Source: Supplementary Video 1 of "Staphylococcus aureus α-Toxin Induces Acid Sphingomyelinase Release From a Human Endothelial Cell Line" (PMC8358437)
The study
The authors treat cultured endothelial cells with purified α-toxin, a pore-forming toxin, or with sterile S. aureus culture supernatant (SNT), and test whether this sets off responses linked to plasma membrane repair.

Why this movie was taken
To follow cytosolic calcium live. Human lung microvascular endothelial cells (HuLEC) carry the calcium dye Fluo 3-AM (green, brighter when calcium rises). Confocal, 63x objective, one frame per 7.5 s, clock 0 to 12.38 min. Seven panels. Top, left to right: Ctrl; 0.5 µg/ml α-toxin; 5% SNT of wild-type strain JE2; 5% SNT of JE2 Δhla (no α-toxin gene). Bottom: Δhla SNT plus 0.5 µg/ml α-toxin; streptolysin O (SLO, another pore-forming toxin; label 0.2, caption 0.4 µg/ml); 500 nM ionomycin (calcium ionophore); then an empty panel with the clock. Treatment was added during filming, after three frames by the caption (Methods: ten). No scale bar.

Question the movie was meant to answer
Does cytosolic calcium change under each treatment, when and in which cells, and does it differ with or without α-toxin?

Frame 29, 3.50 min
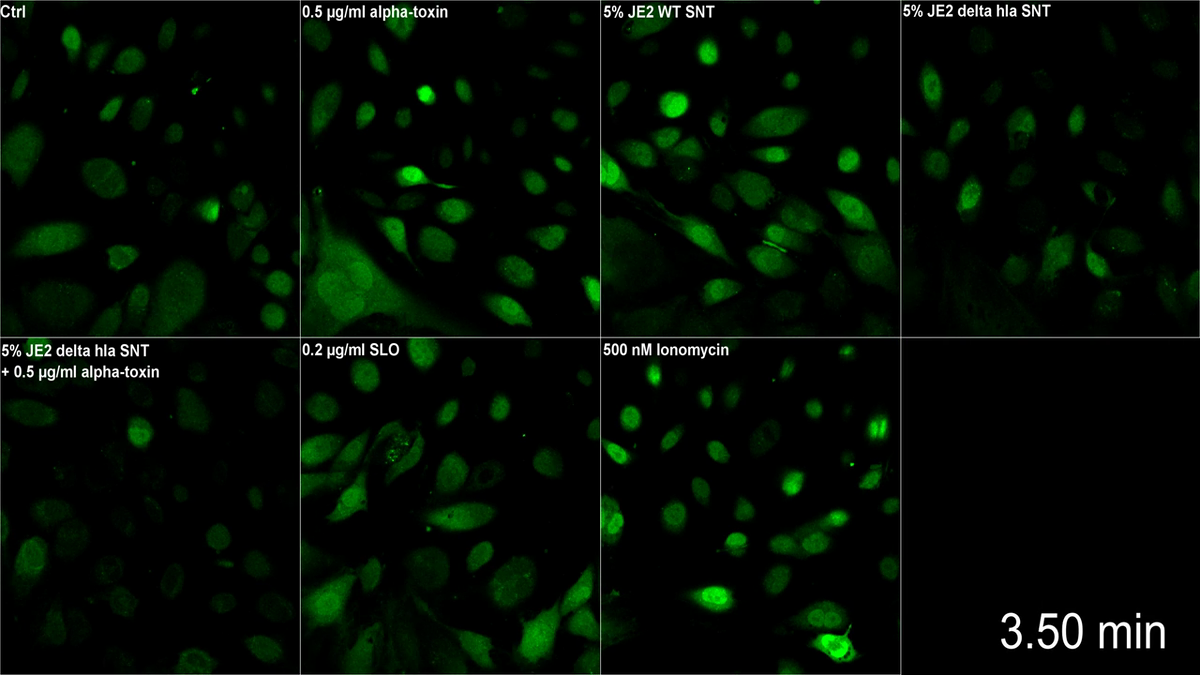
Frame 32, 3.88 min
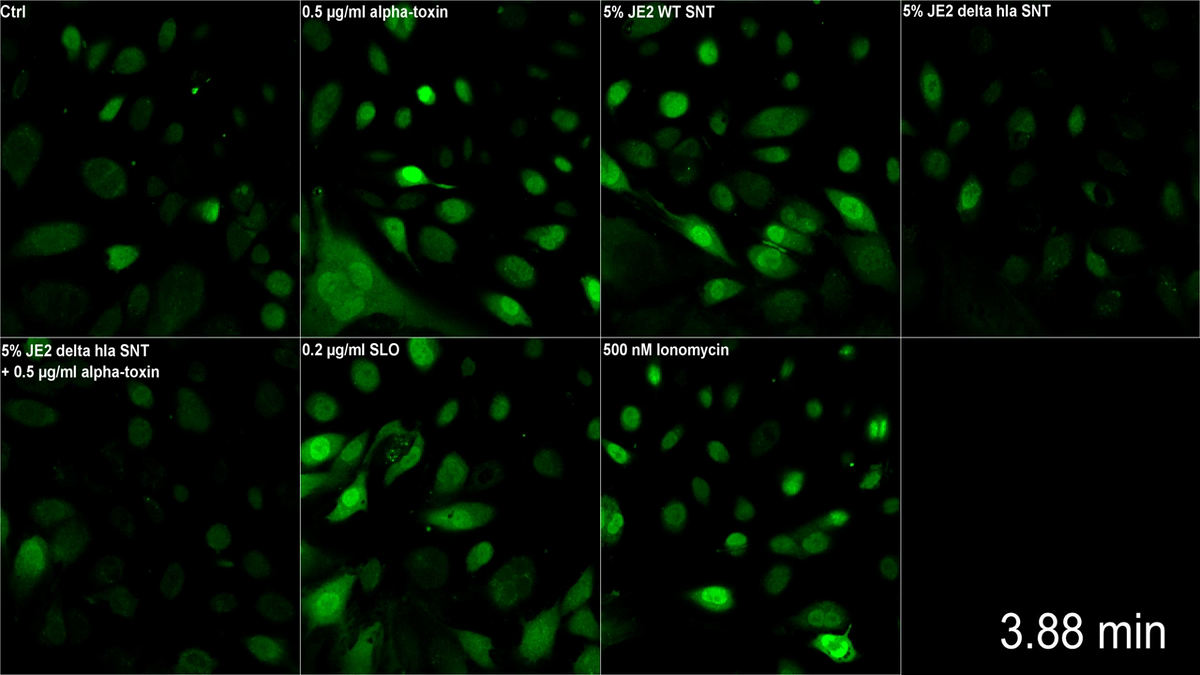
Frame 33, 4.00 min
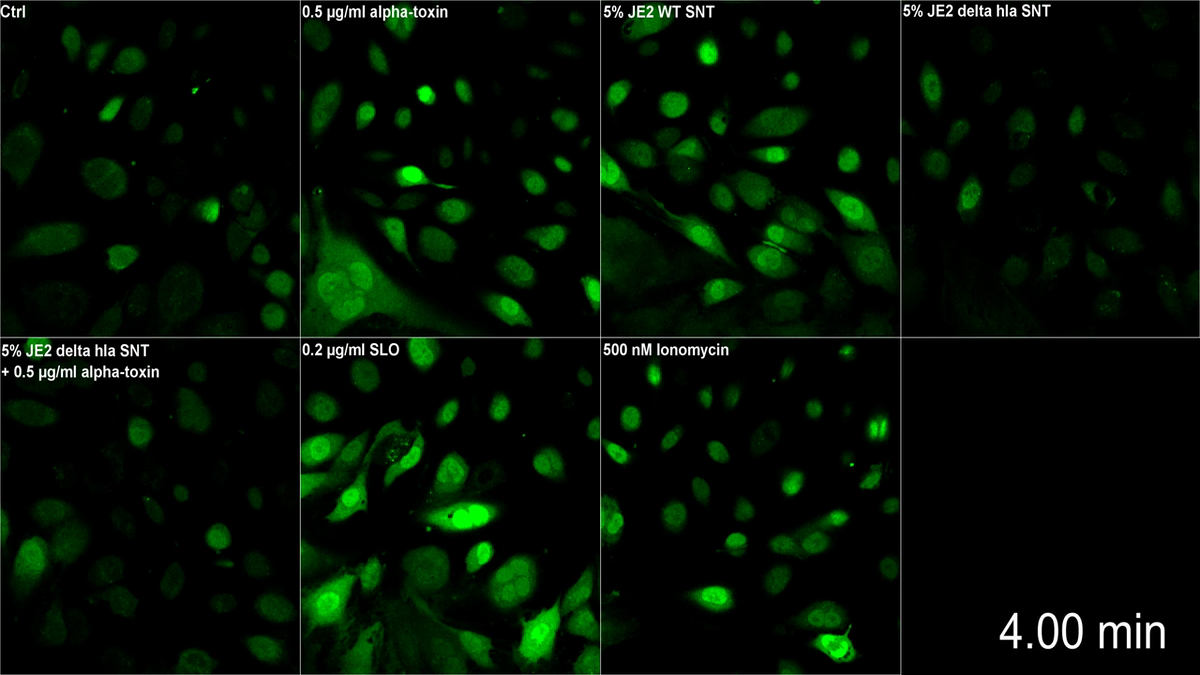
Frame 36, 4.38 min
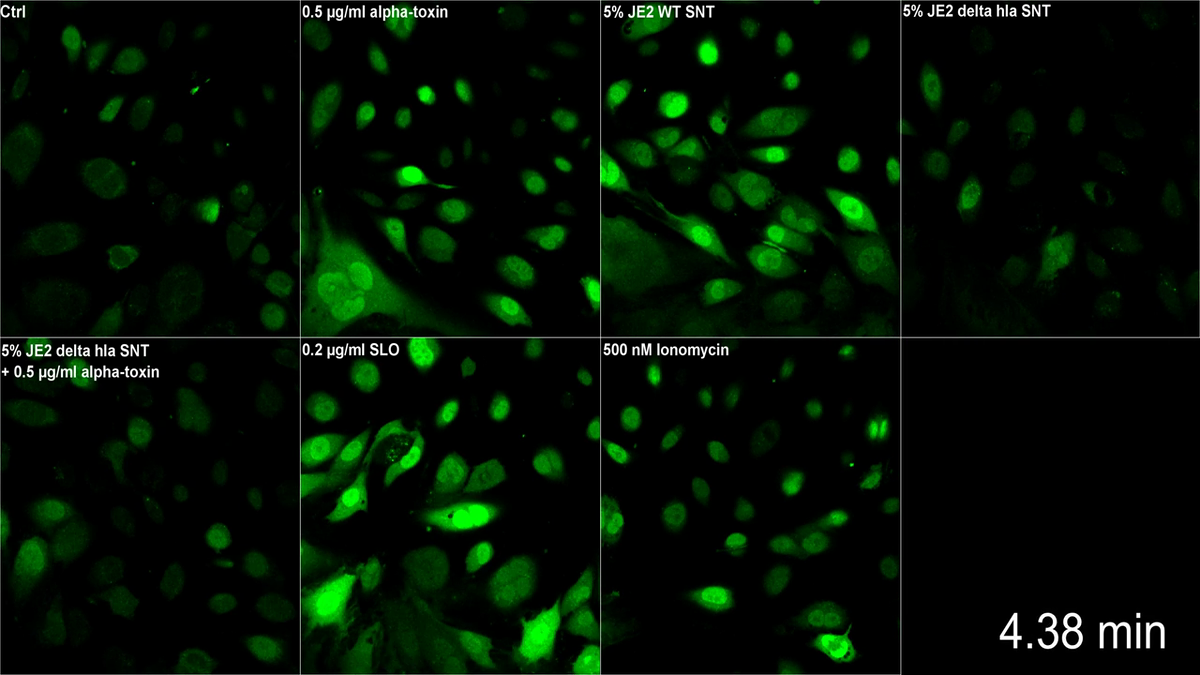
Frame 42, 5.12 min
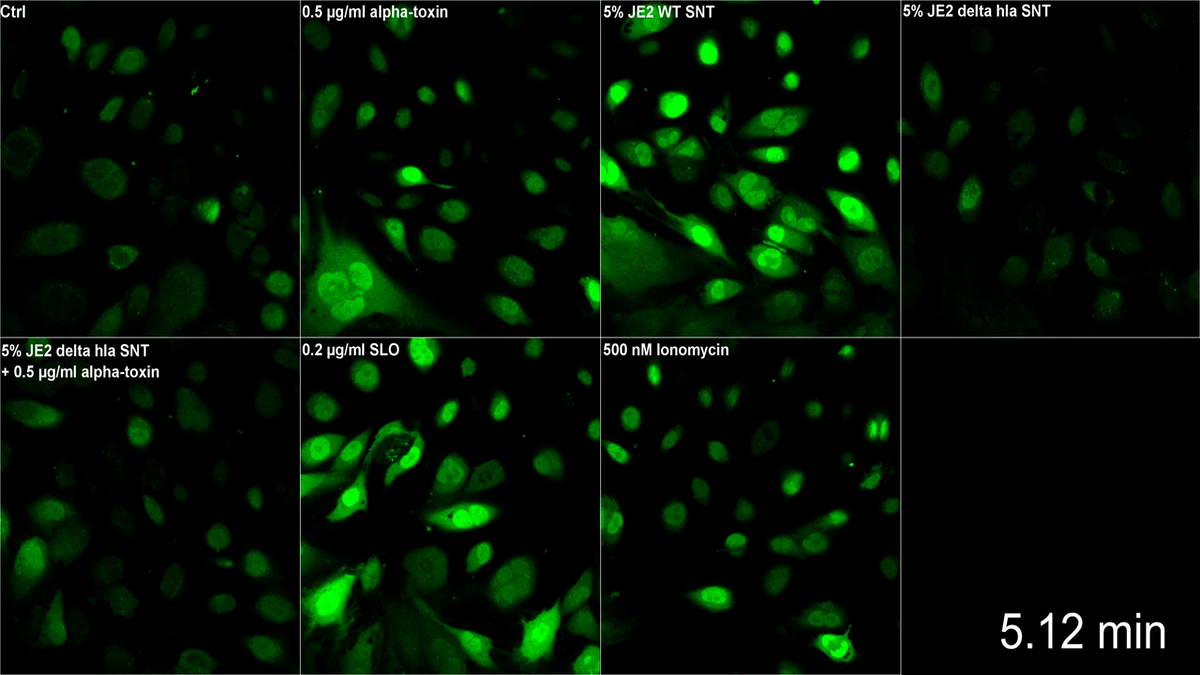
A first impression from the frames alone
Α-Toxin gives one shared calcium pulse that ends in all cells while toxin is still present. Seen: after a lag, nearly every α-toxin cell climbs smoothly (from about 2.75 min), crests near 4.4 and falls together to near its start by about 6.1. Wild-type supernatant cells repeat this rise and fall about a minute later. Nothing in the background describes a washout. Known: stable α-toxin heptamers are generally considered slow to be removed, while SLO lesions reseal within minutes, yet here the α-toxin cells recover more completely than many SLO or ionomycin cells. Inference: calcium entry may be self-terminating rather than a plain leak. Candidates are depolarisation reducing the driving force, emptied stores ending a release-plus-store-operated phase, pore closure by calcium, or fast removal of the first pores.

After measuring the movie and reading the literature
Toxin calcium pulse fades; cells then stop flickering
Endothelial cells given a staphylococcal pore-forming toxin show a shared calcium pulse lasting a few minutes, already plotted in the paper, and in this one movie nearly all of them no longer show their spontaneous calcium flicker afterwards.

What cannot be tested comes first: there is one field per condition, no other movie, and no experiment here that separates entry, extrusion, stores and dye. The cause of the fall is open.

The pulse itself is real. With purified α-toxin 29 of 30 cell regions rise and all 29 lose at least half the rise; with wild-type supernatant 48 of 48 do both. They crest at 4.4 and 5.4 min. An earlier response to the addition itself precedes it, seen in control too. α-Toxin cells do return to their own starting mean (25 of 30), wild-type supernatant cells mostly do not (17 of 48), and both end above the control, which drifts down to 0.62. The same toxin dose in Δhla supernatant instead climbs slowly, with 3 of 34 regions near their start at the end. So a shared pulse that ends is not a fixed property of the toxin, although that panel may carry less effective toxin. Ionomycin declines as well, so a falling signal does not prove that entry has ended.

The feature the averages hide is what follows. Most control cells flicker to the end (34 of 44), as do many Δhla cells (21 of 34). After the pulse, flicker is seen in 2 of 30 α-toxin regions and 0 of 48 wild-type supernatant regions, and in 0 of 31 with ionomycin. The difference survives brightness matching. In Δhla supernatant plus toxin, flicker continues in 27 of 34 and drops to 3 of 34 only in the last minute and a half.

Several measurements limit this. One α-toxin region kept flickering repeatedly. The Δhla-plus-toxin cells also fell quiet for about a minute at low calcium and then restarted, so quiet can be reversible and does not require raised calcium. SLO cells barely flickered beforehand, so they say nothing.

My preferred reading, inferred and at about 35%, is that toxin-driven elevation disables store-based spiking while extrusion and reduced entry settle calcium at a steady level. Self-terminating entry and pore removal remain possible. Dye loss is disfavoured by a preserved nuclear-to-cytosol ratio, measured in one large cell.

The source paper plots the rise and fall in Figure 1C over four experiments and leaves the entry route open; Figures 2 and 3 concern repair markers, not calcium. The nearest other paper opened shows a lagged rise in airway cells without a reported fall or flicker. The original finding is thus already in print; the loss of flicker is a one-field lead worth a replicate with an agonist challenge.

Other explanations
(a) Self-terminating entry (depolarisation, calcium-dependent closure), about 20%. For: fast shared fall in 29/29 and 48/48 responders; α-toxin depolarises airway cells (stated in PMC6409578). Against: same toxin dose in Δhla SNT mostly did not fall (3/34 near start at the end). That panel may simply carry less effective toxin, so this is weak.
(b) Fast removal or repair of pores, about 20%. For: source paper shows LAMP1 recruitment, ASM release and more endocytosis (Figures 2, 3), though most of it measured at 10-30 min; no LDH release. Against: flicker did not resume within 6 min in 28/30 and 48/48; α-toxin recovery is described as slow and independent of extracellular calcium (PMC5312083).
(c) Loss of cytosolic dye, about 10%. Against: in the one multinucleate cell measured, nuclear/cytosol ratio is 1.66 before, 1.95-2.03 at peak, 1.70 late; flat late level; level above pre-treatment minima in 19/30 and 41/48. Not excluded.
(d) Metabolic failure stopping spikes, about 7%; α-toxin ATP release is known in airway cells (PMC5198559). Against: calcium is still cleared during the fall (inference).
(e) Imaging artefact, about 3%: drift small, and control flicker survives in the same file at the same brightness.
Remainder (about 5%): something else.

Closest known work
PMC8358437 (source, opened): the same pulse and fall as mean traces. Left as new: per-cell counts, timing, and the late loss of flicker.
Nearest other paper opened: PMC6409578 (passages): α-toxin on airway cells with Indo-1, slow rise after a 3-8 min lag, explained as influx exceeding extrusion. Same: toxin, lag, rise. Differs: averaged recordings of airway cells, no fall or flicker in the passages read.
PMC5312083 (passages): phobalysin/VCC, Fluo-8, 3 min recordings, VCC rise blocked by suramin; calls α-toxin recovery slow.
PMC5584975 (passages): ExlA in HUVEC/A549, Fluo3 in five cells each; its reference list names an Infect Immun 2008 paper in which listeriolysin O desensitises immune cells to later calcium signals by emptying stores (PMC2223449; not available, a check, title only). This is the nearest kind for the silence.
PMC4385656 (passages): review, LLO causes calcium oscillations in mast cells.
PMC5198559, PMC3717774, PMC7996177, PMC3931818: passages only; no loss of spontaneous spiking found. Eichstaedt 2009 (Cell Calcium) was not read and is the main gap.

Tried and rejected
Travelling wave: no dependence of peak time on x or y. Drift: <=1.5 px. Global focus flicker in control: mean late inter-cell correlation 0.15. Low flicker as a brightness effect: survives matching and holds in dim regions too. Dye retreat to organelles: ratio kept, one cell only. My earlier wording that the silence is permanent and α-toxin recovery incomplete was too strong: 25/30 regions are back at their pre-treatment mean, and Δhla+α cells went quiet and restarted. Segmentation misses a few α-toxin cells near the giant cell and merges or splits some in WT, so counts are of regions. Abstract searches for toxin-induced loss of oscillation found no match, which is weak evidence.

